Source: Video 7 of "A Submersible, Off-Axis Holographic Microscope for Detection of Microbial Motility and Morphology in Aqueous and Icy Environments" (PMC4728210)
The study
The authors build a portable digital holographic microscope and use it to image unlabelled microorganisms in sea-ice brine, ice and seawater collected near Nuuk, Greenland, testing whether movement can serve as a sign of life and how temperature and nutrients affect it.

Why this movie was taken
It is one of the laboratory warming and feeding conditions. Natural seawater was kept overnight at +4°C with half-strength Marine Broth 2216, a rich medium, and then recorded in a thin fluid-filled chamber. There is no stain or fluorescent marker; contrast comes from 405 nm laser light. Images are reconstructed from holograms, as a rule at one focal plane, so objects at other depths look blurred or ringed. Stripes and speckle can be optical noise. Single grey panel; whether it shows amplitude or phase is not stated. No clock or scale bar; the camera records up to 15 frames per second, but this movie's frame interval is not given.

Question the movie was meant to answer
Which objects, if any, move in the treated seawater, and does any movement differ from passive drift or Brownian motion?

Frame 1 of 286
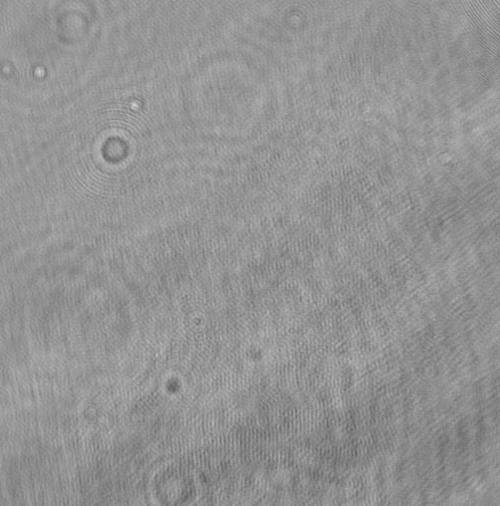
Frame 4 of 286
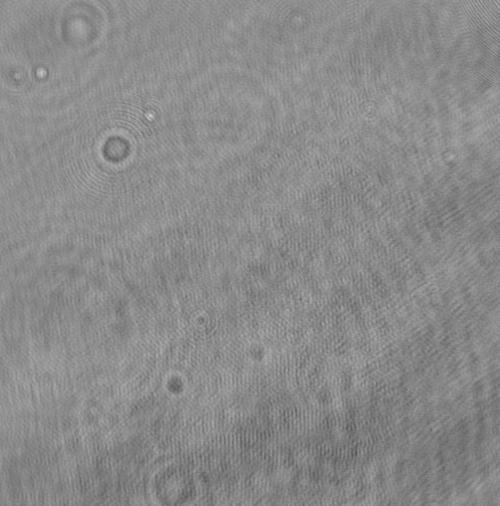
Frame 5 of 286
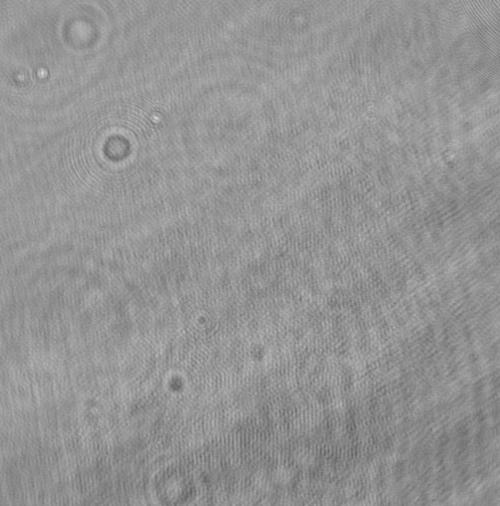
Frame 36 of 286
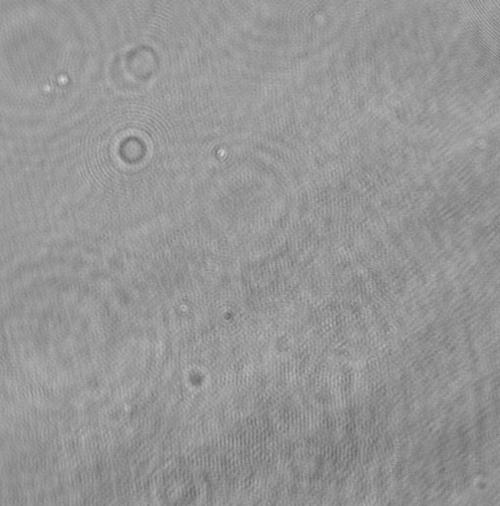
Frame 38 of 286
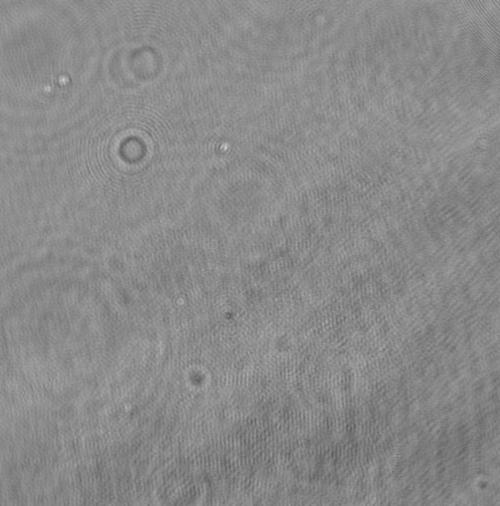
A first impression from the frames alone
The 'unsettled' upper ring travels a smooth, even arc at constant blur, as a continuous swimmer near a surface would. By rough reading, this body keeps a nearly constant pace of about four times the drift of the large ringed body. Its heading rotates steadily in one sense by about 70 to 80 degrees, first toward the lower edge and then toward the upper one. Its ring size hardly changes, so it probably stays at one depth. The second ring beside it has similar blur, yet it shuttles both ways, so a uniformly fast current at that depth is unlikely if the blur means similar depth. In other work, flagellated cells near a wall swim in smooth arcs because body and flagellum counter-rotate. This may therefore be a second motility style, with smooth curved swimming and no reversals, beside the run-reverse-flick swimmer. A curved streamline remains possible.

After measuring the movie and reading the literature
Out-of-focus microbe swims one smooth arc
One blurred object near the top of the movie moves along a smooth arc far faster than the drifting particles and without turning back, so it is very probably swimming, but what it is and why its path bends were not settled.

What could not be tested comes first. No passive particle lies at the ring's exact place and depth, the chamber walls were not located, shear along depth was not measured, and the cell is too blurred to identify. The claim rests on one object, 1 of 3 swimmers tracked in one recording.

What is seen: a blurred ring enters at upper left, dips, and leaves through the upper edge. Without the 41 repeated frames, it moves 2.74 px per step with little variation, about 4.5 times the large ringed body's drift, while its heading turns 70 to 87 degrees in one sense. Rotation is one-signed in five of five sub-segments but uneven. No sharp turn occurs, whereas the hand-seeded zig-zag swimmer makes about six in a similar interval.

Is it drift? Passive headings also turn in the same sense across the field, so that mattered. A field fitted to six passive bodies and one ring would carry a particle from the ring's start to only (129,46); the ring ends at (311,8). The field's rotation is about twenty times too weak. The passive ring closest in defocus moves at about 1 px per step without the arc, but it sits elsewhere and somewhat nearer focus. A heavily blurred body at the left moves slowly in another direction, so one field does not describe every depth. Swimming is still about 92% likely.

Is a wall bending the path? That is untested, and the evidence is mixed. The ring shrinks from 15 to 13 px. Refocusing is flat until frame 57 and then falls from about 240 to 200. Constant depth is thus possible early, but not throughout. The control ring itself varies by about 1.5 px, which weakens this. The neighbouring reversing swimmer has two runs bending in the same sense, two flat and one opposite. Wall circling is disfavoured at about 20%; intrinsic curvature or a wide helix is only a guess at about 50%.

The paper's text and Figs 6, 7 and 8 report zig-zag bacteria here and do not trace the arc. S4 shows the ring but is the same recording; none of the three independent movies opened shows a comparable arc. The nearest work opened, PMC3909247, already describes smooth bending swimming beside zig-zag swimming in one bacterial species. What is left is one new example, of modest interest. A practical by-product is that refocusing this grey movie turns blurred rings into sharp tracks.

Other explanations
Drift along a curved streamline: about 5%. For: the same-sense curvature of passive headings, no exactly matched tracer, and different motion at one other depth. Against: speed, direction and vorticity tests.
Wall-induced circling: about 20%. For: one-signed rotation; flat refocus distance to f57; ring C has one run of the same sense (-83+/-4 deg, f86-124). Against: later depth change; C's other measured runs are the same sense (-42+/-12), flat (-6+/-12, -6+/-8) and opposite (+27+/-7), with C's linking imperfect. Drift-corrected radius 93-124 px; no reliable scale to compare with published wall circles.
Identity, all inference and not resolved by the images: small eukaryote about 45% (paper reports motile eukaryotes in all samples; A is slower than the zig-zag cell and has more refocused contrast than C); same run-reverse type in an unusually long run about 25% (only one zig-zag cell sets the reversal baseline; its lab-drift-corrected speed is 5.1 px/step); another bacterium about 30%.
Identity swap or tracking artefact: about 3%.

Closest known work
Nearest: PMC3909247 (opened, selected passages): holographic 3D tracking of cultured Pseudomonas aeruginosa, with a smooth 'meander' pattern without sharp direction changes and an oscillatory zig-zag pattern, sometimes in one trajectory. Same: smooth bending versus sharp reversing. Differs: 35 identified bacteria with full 3D tracks, against one unidentified object here. Left as new: only that one such arc occurs in this nutrient-fed seawater recording.
PMC4728210 (opened, source): same recording, zig-zag only; Fig 8D and 6D show non-reversing bending tracks in other samples.
PMC5069736 (opened, selected passages): depth-coded holographic tracks from brine with one eukaryote in a circular pattern. Differs: different recording; text and caption only seen.
PMC12423643 (opened, selected passages): track curvature rises towards a wall and speed falls within about 15 um. Differs: wall distance measured there, unknown here.
PMC1367047 (swimming in circles near boundaries): tried, not in the open collection, so not used as a test.

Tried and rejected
Automatic tracks of ring C and the zig-zag swimmer lost the object or locked onto another; the zig-zag figures use the hand-seeded track in a check, and C's run data in a check rest on imperfect linking. Patch tracks of faint passive rings locked onto fixed background and were replaced for L by background-subtracted ring tracking. S4 was rejected as a replicate: same recording. Speeds in um/s and depth change in um are not claimed, because Fig 7E and 8E disagree on duration and the movie has no scale bar. Refocusing treats the grey movie as amplitude, which is unstated, so distances are relative; late frames lie near the image edge.

